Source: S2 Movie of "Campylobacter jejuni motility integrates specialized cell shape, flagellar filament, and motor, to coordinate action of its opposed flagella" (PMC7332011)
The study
C. jejuni has one flagellum at each pole. The authors fluorescently label the flagellar filaments and use high-speed video microscopy to study how the two opposed flagella are used during swimming, in different media and mutants.

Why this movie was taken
It is part of the basic description of swimming in the reference strain EJC28 (flaA S397C, called WT in the paper), whose major flagellin FlaA carries a cysteine for dye labelling. Filaments are labelled with DyLight 488 maleimide (shown green, judging by the dye) and cell bodies with the membrane stain FM 4-64 (shown red, likewise). FlaB, which forms the part of the filament nearest the cell, is not labelled. Two panels: left, Mueller-Hinton broth with 0% methylcellulose; right, with 0.5% methylcellulose, which raises viscosity. Epifluorescence. Whole area 31.2 × 26.0 µm (about 65 nm per pixel), 2.75 s in total. No clock or scale bar is printed; the exact interval between distinct frames is unsure, as the file appears to repeat frames.

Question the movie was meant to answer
Where are the flagellar filaments relative to the cell body while cells swim, and does this differ between the two media?

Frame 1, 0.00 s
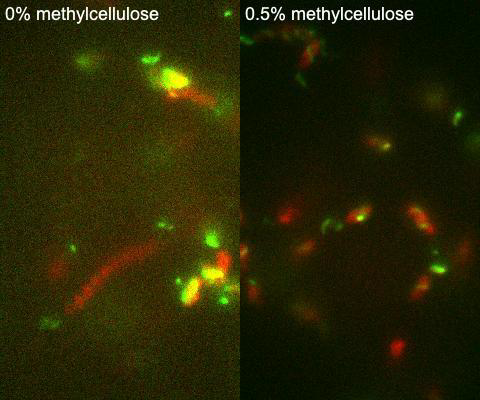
Campylobacter jejuni is a helical rod with a flagellum at each pole, and each flagellum has its own ion-driven rotary motor turning a hook and a helical filament. This raises a mechanical problem: if both filaments trailed outward and pushed, they would oppose each other. In some other polarly flagellated bacteria a filament can wrap back around the body, so filament position could reveal how the two motors cooperate. DyLight marks the FlaA part of each filament and FM 4-64 the cell envelope, while methylcellulose tests the effect of higher viscous load.

In plain broth, one unusually long cell, about 7 µm and perhaps not yet divided, has FlaA signal beyond both poles. Gaps separate the signal from the body, as expected if unlabelled FlaB forms the filament bases. Nearby cells are clumped, so their filaments cannot be assigned. In methylcellulose, several shorter cells, about 2–3 µm, carry FlaA signal over the body, and some also have signal off a pole, including a curved segment near one cell. That overlap fits wrapping, but a filament lying above or below the body would look similar, and isolated pieces may be shed filaments. One frame cannot show which cells are swimming, or in which direction.

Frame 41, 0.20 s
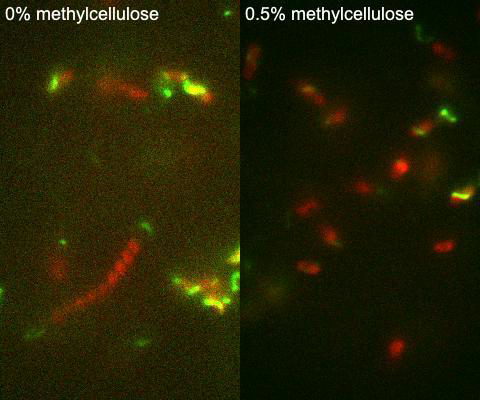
The long cell in plain broth behaves as if its two motors oppose each other. Both filaments stay beyond the poles in every frame, and the cell advances only about 1 µm while its curvature changes and its helical coils become visible. The body is probably rolling against filament rotation, though flexing could contribute. Overlap with FlaA is not confined to methylcellulose: in broth, a short cell carries a filament obliquely across its body as it travels about 2 µm. A nearby clump also separates as its cells move apart.

In methylcellulose, short cells swim rapidly. Two can be followed on steady, nearly straight paths for about 3.5 and 6 µm over the last 0.1 s, the faster with faint FlaA at its rear, while another stays in place, probably stuck. One cell now has FlaA slanting across its body plus a bright filament beyond one pole, and another has a sinuous filament across it. These fit one wrapped and one extended flagellum, but the first cell's direction is unclear.

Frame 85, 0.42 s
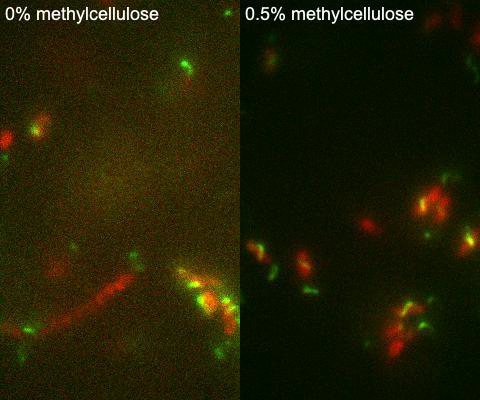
In methylcellulose, the two flagella now look like cooperating rather than opposing propellers. Neighbouring swimmers head in different directions, yet each keeps its extended filament at the rear, which rules out a shared drift. The cell whose direction was unclear moves steadily away from its extended filament, and so does the cell with the sinuous filament across it; each covers about 10 µm. A third cell crosses the first's path going the other way, its filament also trailing. The FlaA that travels along with some of these bodies is probably the leading-pole flagellum, wrapped back so that both filaments push the same way. Its attachment to the leading pole is not resolved.

In broth, the long cell still has filaments outside its poles and moves only 1–2 µm. Its bend flips repeatedly, favouring rolling of a curved body, although an arriving cell now confuses one pole. A short cell freed from the clump also shows a bright filament off each pole for about 0.05 s before it blurs, so both-extended flagella are not peculiar to long cells. Another short cell travels about 3 µm with FlaA over its body, so wrapping may not require methylcellulose.

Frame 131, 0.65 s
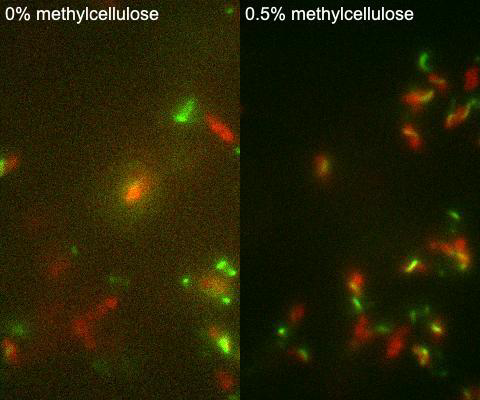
Cells in methylcellulose keep one flagellum extended behind, whichever way they swim. One cell travels about 10 µm over the last 0.11 s with its filament always trailing, while another leaves the opposite way, its filament also behind. A swimmer passing the stationary cell has FlaA on its body and a second filament trailing. A further cell covers about 10 µm carrying a sinuous filament, often nearer its front, which argues against chance overlap and fits a leading flagellum wrapped backward. It shows no clear trailing filament, perhaps because that one is short or out of focus.

In broth, a short cell moves only about 3 µm in 0.23 s with FlaA over its body, so wrapping alone probably does not ensure fast swimming. A newcomer appears to have filaments beyond both poles, though ownership of the front one is uncertain. The long cell still makes little progress; its shortened, V-shaped outline is probably tilt plus overlap with a cell that moved in, not division.

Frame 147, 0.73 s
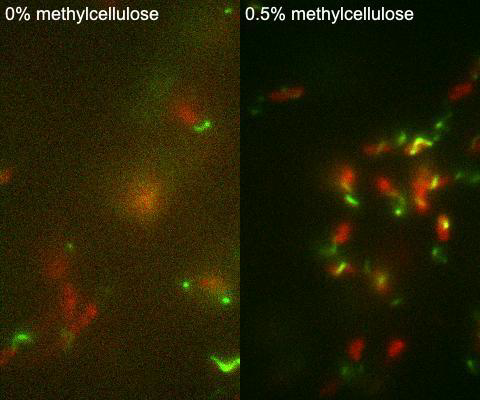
In methylcellulose, wrapped and extended flagella appear to be working together in the same cells. The clearest case travels about 7 µm over this interval with bright FlaA on the front half of its body and a second filament trailing. A neighbour on a parallel, steady path keeps its rear filament behind while that filament's tilt and shape change, as expected for a rotating helix. Another swimmer carries an oblique filament across its body for nearly 5 µm, with faint FlaA following. A cell entering in the opposite direction also trails its filament. One cell blurs and vanishes without sideways travel, so it probably left the focal plane.

In broth, the newcomer moves only about 2.5 µm. FlaA stays ahead of it as it advances, strengthening the case that it owns this front filament as well as the rear one. That fits an unwrapped leading flagellum working against the trailing one. Another cell, with FlaA spots beyond both ends, makes almost no progress, though it may be stuck.

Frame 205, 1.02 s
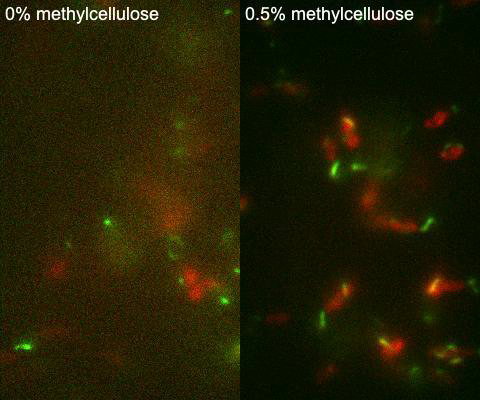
Wrapped and trailing filaments keep their places in methylcellulose as swimmers pass in opposite directions. One cell covers nearly 20 µm in about 0.24 s with FlaA over its body throughout. A second swims the other way for about 10 µm in the last 0.14 s, its filament always behind while changing shape, as expected for a rotating helix. The best new evidence for wrapping is a third cell, on which FlaA first traces a loop around the body, then lies at the leading half, with a second filament apparently trailing. A filament merely above or below the body would be less likely to do this.

In broth, one cell also swims productively, about 7–8 µm in 0.24 s with a filament trailing, so slow progress there is not universal. No filament is resolved ahead of it; its leading filament could be wrapped or out of focus. The cell with FlaA beyond both ends stays put, so it is probably stuck and poor evidence for opposing propellers.

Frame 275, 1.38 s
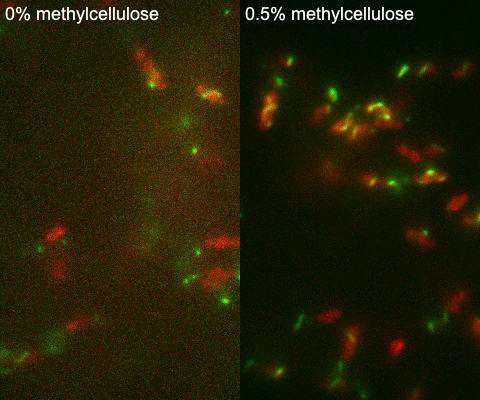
Wrapped and extended filaments again work as a pair in methylcellulose, now in the clearest example so far. A short cell covers about 15 µm in 0.17 s along a nearly straight path with bright FlaA on its body throughout, while a fainter filament is visible behind it for part of the run. Two other cells pass in opposite directions, each travelling nearly 8 µm in 0.12 s with an extended filament at its rear, so travel direction seems to determine which pole's filament stays extended. Near the end, FlaA zigzags across some bodies, as a helical wrap would. The motors probably turn both filaments so that their thrusts add, but no cell is caught wrapping or unwrapping.

In broth, one cell moves about 3 µm in 0.18 s with FlaA mostly ahead of it, probably an unwrapped leading filament. Two others carry FlaA over their bodies but advance only about 2 µm. Wrapping therefore occurs without methylcellulose, though these cells remain much slower.

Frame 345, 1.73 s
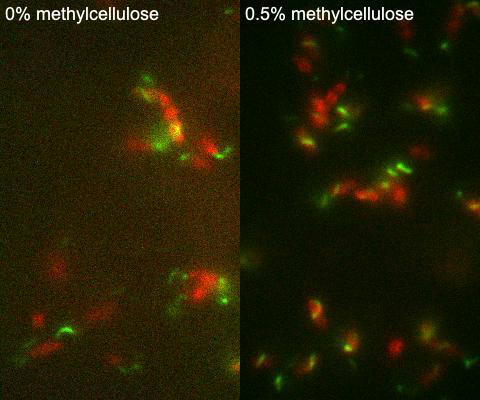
A broth cell now shows the same division of labour seen in methylcellulose, but more slowly. It advances about 3 µm in 0.35 s with FlaA on its leading half, while a faint second filament follows its rear pole across a gap, as expected for one wrapped and one extended flagellum. A short cell keeps FlaA over its body for about 4 µm until it overlaps this one, so ownership near the end is less certain. A third swims about 5–6 µm, but its filaments are poorly resolved.

In methylcellulose, three overlapping swimmers part in three directions near 1.56–1.60 s, and their filaments meet in the middle because each trails its own body. One of them runs about 9 µm in 0.1 s with a helical filament behind and no clear FlaA on its body, so a single visible rear filament can accompany a fast run; its leading filament may be short, missing or hidden. Crossing paths make many other identities uncertain.

Wrapping thus may let thrusts add in both media, but does not set speed alone. C. jejuni is known to swim faster in moderately viscous media, averaging about 16 µm/s in broth and 32–39 µm/s in methylcellulose at 5–40 cP (PMC10790790); perhaps polymer improves the helical body's grip or stabilizes wrapping. No wrapping or unwrapping event is resolved.

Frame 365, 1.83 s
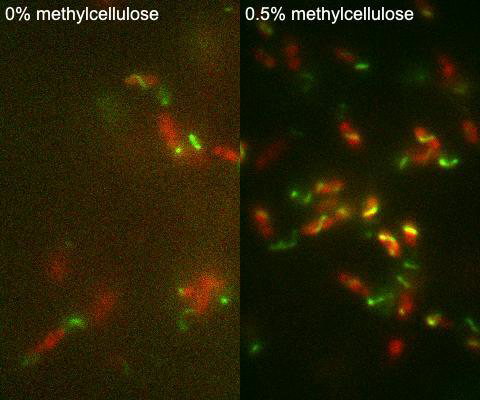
Three swimmers in methylcellulose now repeat the pairing of wrapped and trailing flagella. One carries bright FlaA on its body for about 7–8 µm in 0.09 s, with a second filament trailing across a gap until a crossing cell makes its last position ambiguous. That crossing cell, heading the other way, also keeps its body-associated FlaA for 8–9 µm. The two overlap and separate still carrying it, so the signal moves with each body rather than being a chance superposition. Another pair passes nearly head-on, each with its extended filament behind. One of this pair shows only a weak FlaA spot on its body, so its leading filament may be out of focus, short or missing.

In broth, two cells separate by only about 1–2 µm. One has an oblique filament across its body. A FlaA segment in the gap between them keeps its place behind the rear pole of the other, the long cell with FlaA on its leading half, so it is probably that cell's trailing flagellum. Wrapping occurs there too, but with little progress. No flagellum is seen to wrap or unwrap, so wrapping seems stable over these short runs.

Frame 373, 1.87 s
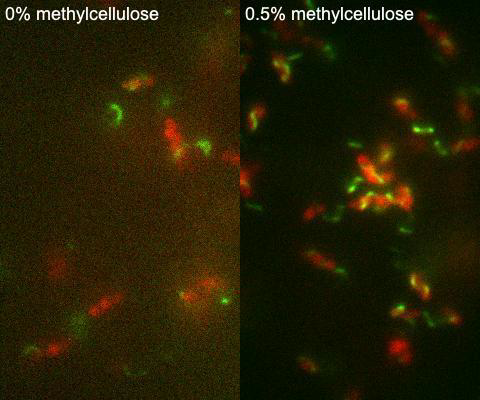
In methylcellulose, both flagella of single cells again appear to drive the same run. The clearest swimmer moves about 2–2.5 µm in 0.04 s with bright FlaA on its leading half and a second filament following across a gap, until it meets other cells. Going the opposite way, a neighbour covers about 3.5 µm with FlaA zigzagging along its body, as a helical wrap would, and probably a faint filament behind. A third travels about 2.5 µm while its rear filament changes tilt and apparent shape between frames, consistent with rotation. Its body shows only weak FlaA, so wrapping is less certain there.

In broth, bodies move less than about 1 µm although a filament beside the upper long cell keeps changing shape, so rotation probably continues without producing much travel. A curved FlaA segment sharpens nearby with no clear body attached; it may be shed, or belong to an out-of-focus cell, and is not evidence of unwrapping.

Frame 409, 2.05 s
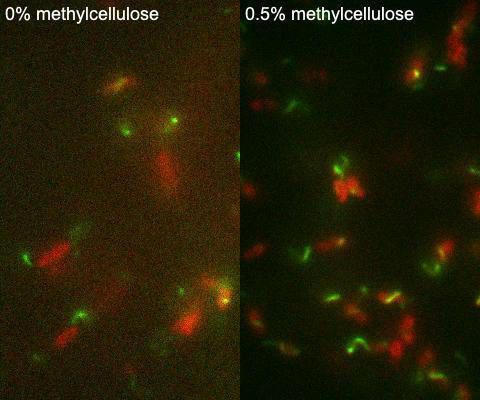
In methylcellulose, wrapped and trailing flagella drive one of the clearest fast runs yet. One cell covers about 8 µm in 0.09 s with FlaA zigzagging over its body and a second filament following across a gap, until its body defocuses. A cell heading toward the opposite side advances 4–5 µm in 0.06 s with an extended, loop-shaped filament behind it, then meets a slower one carrying FlaA obliquely across its body. The earlier crowd separates into individual swimmers within about 0.06 s, so it was a crossing of paths, not lasting adhesion.

In broth, an entering cell advances about 2.5 µm in 0.09 s with FlaA beyond both poles by the end. The front segment keeps ahead of it, fitting an unwrapped, opposing leading filament, though a dim neighbour could own it. A dim body now appears beside the previously unattached curved segment, favouring an out-of-focus cell over a shed filament. No flagellum is resolved wrapping or unwrapping.

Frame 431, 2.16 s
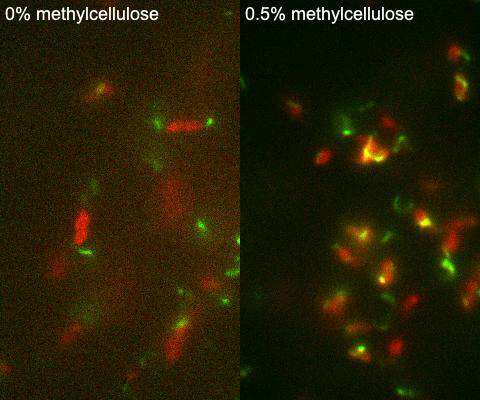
In methylcellulose, swimmers again pair a wrapped flagellum with a trailing one. One cell runs about 6 µm in 0.08 s with bright FlaA along its body and a second filament following. Another, heading the same way, shows the same arrangement for nearly 5 µm. Two more cells cross at right angles, each covering about 7 µm in 0.09 s with its extended filament behind. As they cross, one cell's filament briefly lies over the other's body, then separates in the next frame. Chance overlap can therefore mimic wrapping, but it is brief; FlaA that persists through a run is better evidence.

In broth, a cell settles into focus with FlaA beyond both poles and shifts only about 1 µm. The earlier entering cell turns about 50° and advances just under 3 µm in 0.11 s; its faint front segment mostly reappears ahead as it turns, strengthening its ownership. Both fit opposed, unwrapped filaments. The turning cell's pace, about 25 µm/s, is not slow for this broth, so opposition cancels thrust only in part. No wrapping or unwrapping is resolved.

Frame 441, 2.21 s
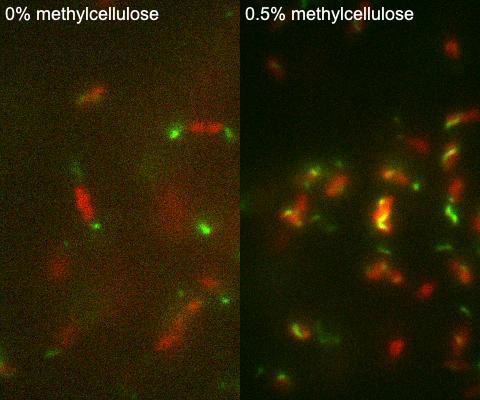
In broth, two cells now move forward although both flagella remain outside their poles, so the opposed thrusts again cancel only partly. Each advances about 1.5 µm in 0.05 s behind a FlaA segment that stays ahead of it throughout, which strengthens ownership of these front filaments. The filaments change shape almost every frame, suggesting continued rotation; perhaps the rear one pushes harder.

In methylcellulose, a cell with FlaA on its body travels about 3.5 µm with a second filament following across a constant gap; the S-shaped FlaA at the end comes from overlap with a slower cell that it catches up. Another covers about 4.5 µm with the same arrangement. Two more cross and separate over 3–4 µm, each with its extended filament still behind.

A stationary cell there has bright membrane stain but no visible FlaA, so body-associated FlaA elsewhere is not simply dye bleed-through. No wrapping or unwrapping is resolved.

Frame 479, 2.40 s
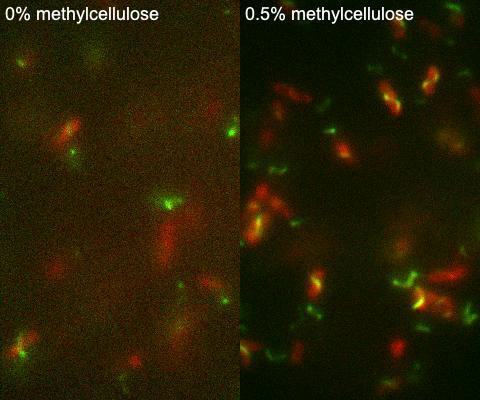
In methylcellulose, paired wrapped and trailing flagella carry two neighbours out of the overlap that produced the S-shaped FlaA. Both leave the same way at different speeds, as expected if one overtook the other. One covers about 8 µm in 0.13 s and the other about 7 µm in 0.16 s, each keeping FlaA on its body; the slower intermittently shows a faint filament behind. Another cell covers about 5 µm in 0.07 s while its bright rear filament changes from spot to line to zigzag, as expected for rotation. Its body shows no clear FlaA, so its leading filament may be hidden, short or missing.

In broth, a cell with opposed filaments still makes about 3 µm in 0.12 s, though its front filament fades from view midway. The curved segment travels nearly 3 µm while changing shape, further favouring attachment over shedding, but two dim bodies could own it. FlaA beside an entering cell shifts from beyond to across its body; rotation or overlap could explain that, so wrapping is unproven.

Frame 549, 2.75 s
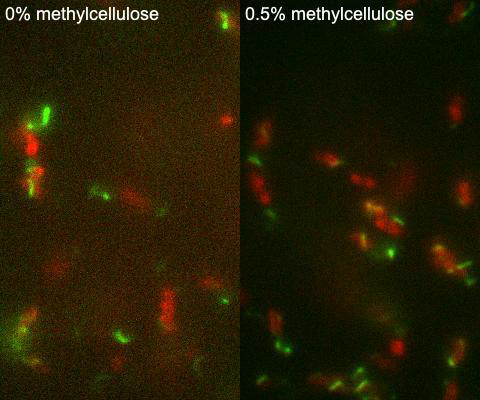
In broth, C. jejuni again moves forward with both flagella outside its poles. The disputed curved FlaA segment now has an owner: one dim body follows it while the other candidate swims about 4 µm away. The owner advances roughly 2.5 µm in 0.24 s behind this front filament, with a faint rear FlaA spot emerging late, so opposed thrusts probably cancel only partly. A brighter cell covers nearly 4 µm in about 0.22 s with its filament trailing; a curved segment ahead of it stays in place as it approaches, so that one probably belongs to a neighbour. A short cell with FlaA over its body covers 2.5–3 µm in about 0.13 s before it meets this cell. That does not show a benefit from wrapping, because cells behind front filaments swam about as fast earlier (2.05–2.21 s).

In methylcellulose, one cell probably travels about 4.5 µm in 0.06 s with FlaA across its body and a second bright filament following at a nearly constant gap, consistent with additive thrust. Another covers about 3 µm in 0.12 s with no FlaA resolved, so filaments can drive swimming unseen.

Overall, wrapping probably occurs in both media, but persistent filaments ahead of moving cells are evident mainly in broth. Higher viscous load may favour wrapping; no wrapping or unwrapping event was resolved.

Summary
Each *C. jejuni* cell has a rotary motor and helical filament at both poles. If both filaments extended outward and pushed, they would oppose each other; wrapping the leading filament back around the body probably lets their thrusts add.

In methylcellulose, swimmers kept an extended filament behind them whichever way they travelled (0.42–2.40 s), most plainly when three overlapping cells parted in three directions, each trailing its filament (1.56–1.60 s). Averaged over 76 runs, FlaA lies on the body and in a second patch just behind it, with almost none ahead. Body FlaA looped at 1.02 s, zigzagged at 1.38 and 2.05 s, and was followed by a second filament at 1.38, 1.83 and 2.16 s. Runs were typically about 40–80 µm/s.

In broth, a long cell with filaments beyond both poles made little progress (0.00–0.42 s). Others advanced behind a leading filament (0.73, 2.05–2.21, 2.75 s), so opposition cancelled thrust only partly. Some broth cells carried FlaA on the body, one with a filament trailing (1.73 s). Displaced cells mostly moved at about 10–30 µm/s. No wrapping, unwrapping or reversal was resolved, so how the arrangement arises remains unseen.

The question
The movie answers partly. In methylcellulose, the usual arrangement is one extended filament at the rear, often with FlaA on the body that probably belongs to the wrapped leading flagellum (0.73, 1.38, 1.83, 2.16 s). A stationary, brightly stained cell shows almost no signal in the FlaA channel, so this is not bleed-through. In broth, arrangements are mixed: filaments beyond both poles (0.00, 0.35, 2.16, 2.75 s) or FlaA on the body (0.20, 1.73 s). The media therefore seem to differ in how often the leading filament stays unwrapped, not in whether wrapping is possible. Attachment to the leading pole is never resolved, passing filaments can mimic wrapping (2.16 s), focus hides some filaments, and broth cells are few and often clumped, so frequencies cannot be established.

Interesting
1. Broth cells advance with filaments beyond both poles (2.05–2.21, 2.75 s). The rear flagellum may push harder, through greater torque, filament length or a different helical shape. In *Helicobacter suis*, cells with both bundles extended also swim, but slower than cells with one wrapped (PMC6158295). Confidence is moderate, because neighbours confuse ownership. Measuring filament length, rotation and displacement in isolated cells would test this.

2. Body-associated FlaA accompanies slow movement in broth (about 10–20 µm/s; 0.65, 1.73 s) but fast runs in methylcellulose, and these broth cells are no faster than those behind a front filament. Wrapping alone therefore does not explain the speed difference; viscosity may improve propulsion directly, perhaps through better grip by the helical body. Other work also finds faster *C. jejuni* swimming in methylcellulose (PMC10790790). Confidence is low to moderate: broth examples are few and focus varies. Comparing confirmed wrapped cells across viscosities, including straight-bodied mutants, would separate these effects.

3. The long, possibly predivisional cell keeps both filaments extended while its bend flips (0.00–0.42 s). Length may hinder wrapping, or an immature new-pole flagellum might behave differently; but a short cell nearby also shows both filaments outside (about 0.35 s), so length cannot be the only cause. This is speculative. Scoring wrapping against length and division stage, including in division-blocked cells, would test it.

